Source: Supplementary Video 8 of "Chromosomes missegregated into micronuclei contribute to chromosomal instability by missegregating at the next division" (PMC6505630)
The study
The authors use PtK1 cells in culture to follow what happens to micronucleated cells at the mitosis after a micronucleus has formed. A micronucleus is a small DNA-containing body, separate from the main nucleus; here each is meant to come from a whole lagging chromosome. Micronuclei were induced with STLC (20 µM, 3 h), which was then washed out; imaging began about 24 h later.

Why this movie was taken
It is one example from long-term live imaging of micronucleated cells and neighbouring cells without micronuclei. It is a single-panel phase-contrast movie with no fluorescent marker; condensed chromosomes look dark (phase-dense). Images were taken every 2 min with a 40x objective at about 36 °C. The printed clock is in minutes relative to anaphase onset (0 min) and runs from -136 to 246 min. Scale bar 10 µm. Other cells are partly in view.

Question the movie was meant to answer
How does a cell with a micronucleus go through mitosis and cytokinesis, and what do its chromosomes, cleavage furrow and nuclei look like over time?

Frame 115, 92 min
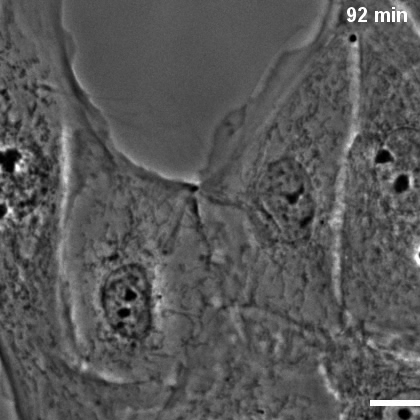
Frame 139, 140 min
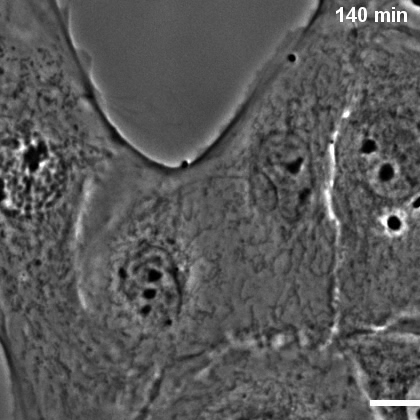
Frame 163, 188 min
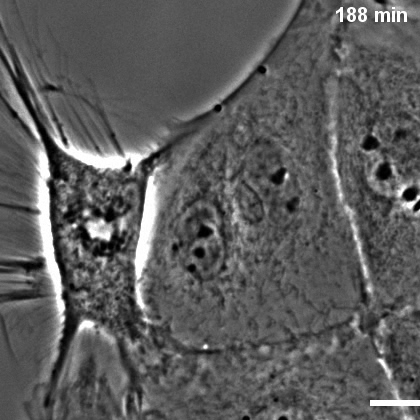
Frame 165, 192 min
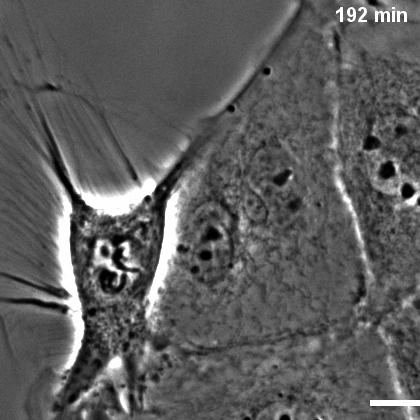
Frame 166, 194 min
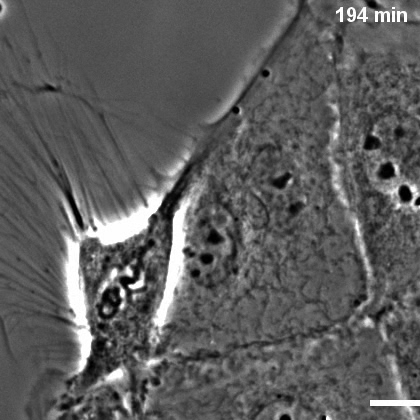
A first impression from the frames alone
A pale oval compartment, probably a second-generation micronucleus, is leashed by a strand to the midbody remnant, and the strand outlasts the border. Frames: a thin strand runs from the remnant toward the compartment from about 76-82 min, remains at 124-140 min after the border is lost, and fades after about 142-146 min. The compartment has its own outline from about 100-108 min to the end, is pale like the parent's micronucleus, and shows no obvious nucleolus. Inference: chromatin of the original micronucleus was caught in the furrow and rebuilt its own envelope while still tied to the bridge, so the micronucleus passed through mitosis and re-formed in a tetraploid cell. A strand that outlasts the border fits chromatin better than a border-associated cable, but membrane or a microtubule bundle is possible.

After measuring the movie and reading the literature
Trapped chromosome re-forms a micronucleus after failed division
In the one cell of this movie whose division failed, a thin strand (identified by the authors as the trapped chromosome) ran through the old division site to a small oval body beside one of the two nuclei and was still visible about 25 minutes after the border vanished; the paper already reports both the strand and the new micronucleus.

What cannot be tested comes first. The movie has no DNA, envelope or tubulin marker, so whether the strand and oval body are chromatin from the first micronucleus is inference. Everything measured comes from one cell.

That PtK1 cell enters mitosis with a micronucleus, starts to cleave and falls back into one cell with two nuclei. The main objects the first reader saw are real. A dark line along the right nucleus is present by about 60-64 min, becomes a closed oval by about 92-106 min and lasts to the final frame. It is roughly 5 by 2.5 micrometres. A thin strand meets its upper tip by eye from about 74-82 min. From 102 to 134 min its contrast is 23-28 grey levels against control means of 10-14. A free tracer still follows it at 144 min, although that tracer failed in 6 of 17 frames. The border disappears after 118 min, so the strand is visible for about 22-26 min longer.

Three points went against the finding. Late on the strand is not leashed to the remnant: at 134-144 min it passes 3.5-4.5 micrometres away and carries on to the left. The compartment is not steadily pale: it was paler than the nucleus in only 4 of 7 sampled frames and matched the parent micronucleus only at the end. And the strand's disappearance at 146 min falls on a whole-field jump, while the nucleus softens and cytoplasmic grain rises, so it may not be a biological event.

The best reading is that the undercondensed chromosome from the first micronucleus was caught by the furrow, stretched across the midbody and re-formed a micronucleus after regression. In other cells, photoactivated micronuclear chromatin lags and ends beside one daughter nucleus (2 of 2 such movies opened; Figure 4), but those furrows did not regress. Videos 3 and 4 show new micronuclei, again without regression. A leftover microtubule bundle, a membrane fold or a nuclear bud is less likely but not excluded.

None of this is new. Figure 7 uses this very cell: arrowheads trace both arms, a white arrow marks this compartment, and the legend says a binucleate cell with a micronucleus results and that by 130 min the trapped chromatin has left the cortex and remnant. Figure 8 draws the same outcome. Earlier work reports micronuclei maintained through most divisions and bridges linked to furrow regression. Only the last-visible time of the strand remains, in one cell and confounded, so the finding scores low.

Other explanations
1. The strand is a residual midbody microtubule bundle or a membrane/cortical fold, and the compartment is an independent micronucleus (about 9%). For: such bundles are phase-visible; no marker. Against: it meets the compartment's tip, is seen about 22-26 min after the border is lost, and leaves the remnant while continuing to the left. Tubulin staining is the missing test.
2. The compartment is a lobe or bud of the right nucleus (about 8%). For: they touch, the shared edge is the most visible line, and the grey level is close to the nucleus in most samples. Against: a closed oval contour beside the main nuclear outline. A narrow neck cannot be excluded. Bridge-derived nuclear buds are known (PMC2851613).
3. The compartment holds a different lagging chromosome (about 5%). Against: the paper finds main-nucleus chromosomes rarely missegregate (Fig 4D-F). This cell was not photoactivated.
4. Vacuole or display artefact (about 1%). Against: seen through about 70 frames and drift.
Figures are approximate and overlap.

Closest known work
Nearest, opened: PMC6505630 (source), same cell, same strand, same micronucleus, same interpretation, and it dates the loss of remnant contact. Left as new: only the last-visible time of the strand, confounded by a field jump.
PMC6051344 (opened, passages): micronuclei maintained in about 70-75% of divisions; no furrow regression or strand in the passages read.
PMC4718638 (opened, passages; includes PtK1): cites persistent bridges causing furrow regression and binucleate cells, and proposes that bridge ends may form micronuclei; fused-chromosome bridges, not a micronucleus-derived chromosome.
PMC2851613 (opened, passages): micronuclei and nuclear buds from chromatin bridges in HeLa H2B-GFP under replication stress.
PMC3343085, PMC7347108 (not opened, search abstracts only): telomere dysfunction with cytokinesis failure; chromosome bridges and chromothripsis.

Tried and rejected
Remnant-to-tip path tracing cannot test a leash because the path is forced to start at the remnant; the free tracer was used, with 6 of 17 frames discarded. Persistent paleness tested and not supported. A sharp biological loss of the strand at 144-146 min was tested against focus and field movement and withdrawn as a claim: a field jump falls on the same frame. No convincing strand between midbody and new micronucleus in Video 4. Vacuole or splicing rejected as the cause of the compartment by its persistence over frames 115-192. Videos 1 and 5 not opened (five-movie limit). DNA, envelope and tubulin tests cannot be run on this movie.

